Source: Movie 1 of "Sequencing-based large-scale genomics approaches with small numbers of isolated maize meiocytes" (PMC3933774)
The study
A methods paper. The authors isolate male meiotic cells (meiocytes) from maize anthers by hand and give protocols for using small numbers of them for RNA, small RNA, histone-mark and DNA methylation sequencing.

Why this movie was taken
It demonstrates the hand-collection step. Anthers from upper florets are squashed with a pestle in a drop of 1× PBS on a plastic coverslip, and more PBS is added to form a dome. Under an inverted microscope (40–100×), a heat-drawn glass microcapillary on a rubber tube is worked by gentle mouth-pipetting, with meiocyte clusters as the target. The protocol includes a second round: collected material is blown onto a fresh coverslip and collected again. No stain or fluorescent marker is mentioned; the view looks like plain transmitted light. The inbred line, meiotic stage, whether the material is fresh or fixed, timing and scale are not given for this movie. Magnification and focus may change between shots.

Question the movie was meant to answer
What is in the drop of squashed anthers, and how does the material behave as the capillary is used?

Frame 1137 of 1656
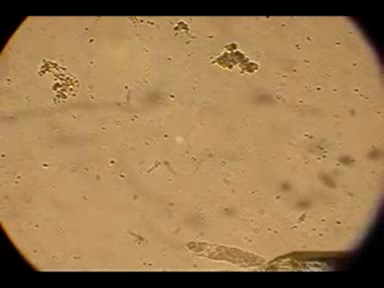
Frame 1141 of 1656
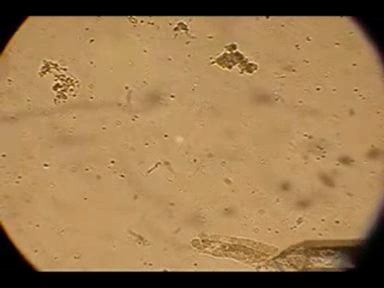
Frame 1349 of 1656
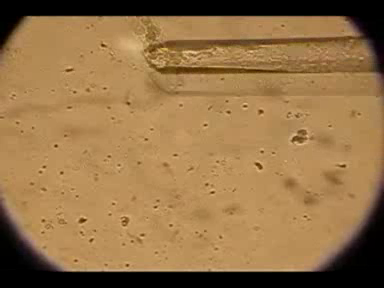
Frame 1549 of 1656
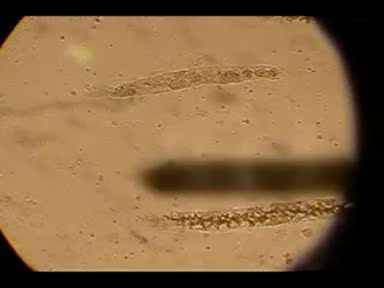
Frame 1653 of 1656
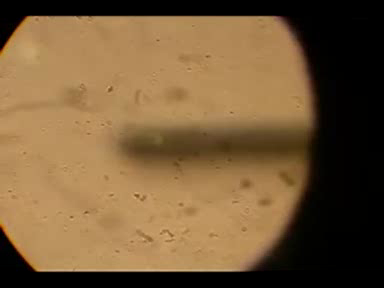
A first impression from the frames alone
An almost empty stretch of sheath carries the pull to cells behind it. A column with a pale tip swings into line and enters the glass while its dense cell mass is still in the trailing part, as described in note 20. Pull therefore passes along material with few visible cells. Intact tapetal cells should look granular, so a clear load-bearing tube leans toward extracellular material such as callose, a lining membrane or wall residue. That is an inference. A continuous tube would explain how cells stay in file without direct contact.

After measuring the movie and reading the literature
Pale end of maize meiocyte column enters first
When a string of pollen-forming cells is sucked into a glass tube, its pale, cell-poor end can go in first with the darker cells still in file behind it, but the movie cannot show what the pale part is made of or that it carries the pull.

What cannot be tested comes first: the movie has no stain, no force measurement and no digestion, so it cannot show what a pale column end is made of or that it bears load.

In grass anthers, male meiotic cells lie in a file in each locule. The first reader saw the last column enter the capillary by a pale tip, and proposed that a cell-poor, probably extracellular, tube carries the pull.

The order is largely right. The pale end is at the upper rim by frame 1639, and the dense mass still trails in 1642 and 1645. The instant of entry is hidden by blended frames and three-frame sampling. The tip is not empty: 73% of dense-part pixels are clearly darker than background, against 51% in the upper pale part and 21% in the last 12 pixels. By eye, a cell-poor end led in 3 of 8 judged column entries, a dark end in 2, and 3 were evenly dense.

Flow speaks against a simple pulling story. A free grain moves steadily toward the mouth, and the untouched column creeps toward the glass, dense and pale parts together. The later swing past the mouth suits a stiff piece turning about its end, but the glass was moving and may have pushed it.

The best test is the column before it, the only one where spacing could be measured. Dark bodies sit in a clear strip with bright edges. Two are 53 px apart before suction and 53 and 55 px during it. A neighbouring gap is nearly the same, so I checked identity: one template size and the tapered tail support the match, a larger template clipped by the frame edge does not decide. The middle body moved about 51 px while nearby grains moved 8 px or less, though some may be stuck. So this one column probably holds together across a cell-poor stretch. Extending that to the target is inference.

Callose or wall residue could do the holding, since callose surrounds rice meiocytes before meiosis, but in early meiosis it is limited to the locule centre. Leaky meiocytes or thin tapetal cells would look the same unstained.

The paper reports broken clusters, lost cells and occasional tapetum; none of its five figures shows columns. Wheat work already describes intact meiocyte columns moved whole. What is left is small: a cell-poor end can lead. Aniline blue, nuclear and membrane dyes, then suction after callose digestion, would settle the rest.

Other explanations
1. An acellular callose or wall tube carries the pull (about 15-20%). For: clear gaps with bright edges on both sides in 1 column; callose fills spaces around premeiotic rice meiocytes. Against: the target tip has outlines and grains; bright edges arise at any optical boundary; in early rice meiosis callose is limited to the locule centre, not an outer sleeve.

2. The pale stretch is cellular: thin or vacuolated tapetum, or swollen leaky meiocytes (about 35%; overlaps the best explanation). For: rounded compartments in the tip; tapetal cells stay attached in rare cases. Against: no nuclei recognisable; resolution cannot decide.

3. Flow alone carries unlinked cells together (about 20% for the target clip, 10% for the 1543-1579 column). For: free grains and the untouched target drift toward the mouth. Against: kept spacing in 1 column; outward swing of the target.

4. The glass pushes the column round (about 35% as a contributor to the swing). For: the pale end lies at the upper rim in 1639 while the glass moves. Against: cannot explain the final entry.

5. Focus, compression or blending makes the tip pale (about 5%). Blending is real at 1636-1648, but the tip is pale in 1624 and 1633 beside the dense part.

These overlap and need not sum to 100%.

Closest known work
Nearest opened: PMC6249822 (MeioCapture, wheat; passages). Meiocytes come out as intact sporogenous archesporial columns, largely free of somatic cells, intact to diakinesis and moved whole by microdispenser. Same: a grass meiocyte column handled as one piece. Left as new: in maize, a cell-poor end can lead, and in one column spacing is kept across a clear gap. Material and load are not shown.

PMC10223186 (review, opened in passages): callose fills spaces around rice pollen mother cells before meiosis, then is limited to the locule centre. Same: a candidate material. Different: rice sections, no mechanics.

PMC4032173 (opened in passages): maize meiocyte transcriptome with the same capillary method; nothing on column mechanics in those passages.

PMC3018465 (not opened): Arabidopsis meiocyte isolation, abstract only.

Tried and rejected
- Empty tip: rejected.
- Paleness from focus or blending: unlikely, as it is present before contact.
- Stage movement during 1564-1579: rejected, fixed debris within 1 px.
- That the dark bodies seen in 1570 are the same two as in 1567 and the column had not moved: tested because positions (20 and 71; 19 and 72) and gaps are nearly equal. Template matching favours the trailing and middle bodies with the smaller template, the larger one is indecisive on the left body, and the tapered tail agrees.
- Free-grain control at 1567-1570: grains mostly still or moving 8 px or less in mixed directions; weak because grains may be stuck.
- Stretch of the pale part in the target: not measurable because of blended frames.
- Seven searches for this behaviour or for callose, sheaths and empty walls around meiocyte columns: no direct match in titles or abstracts.

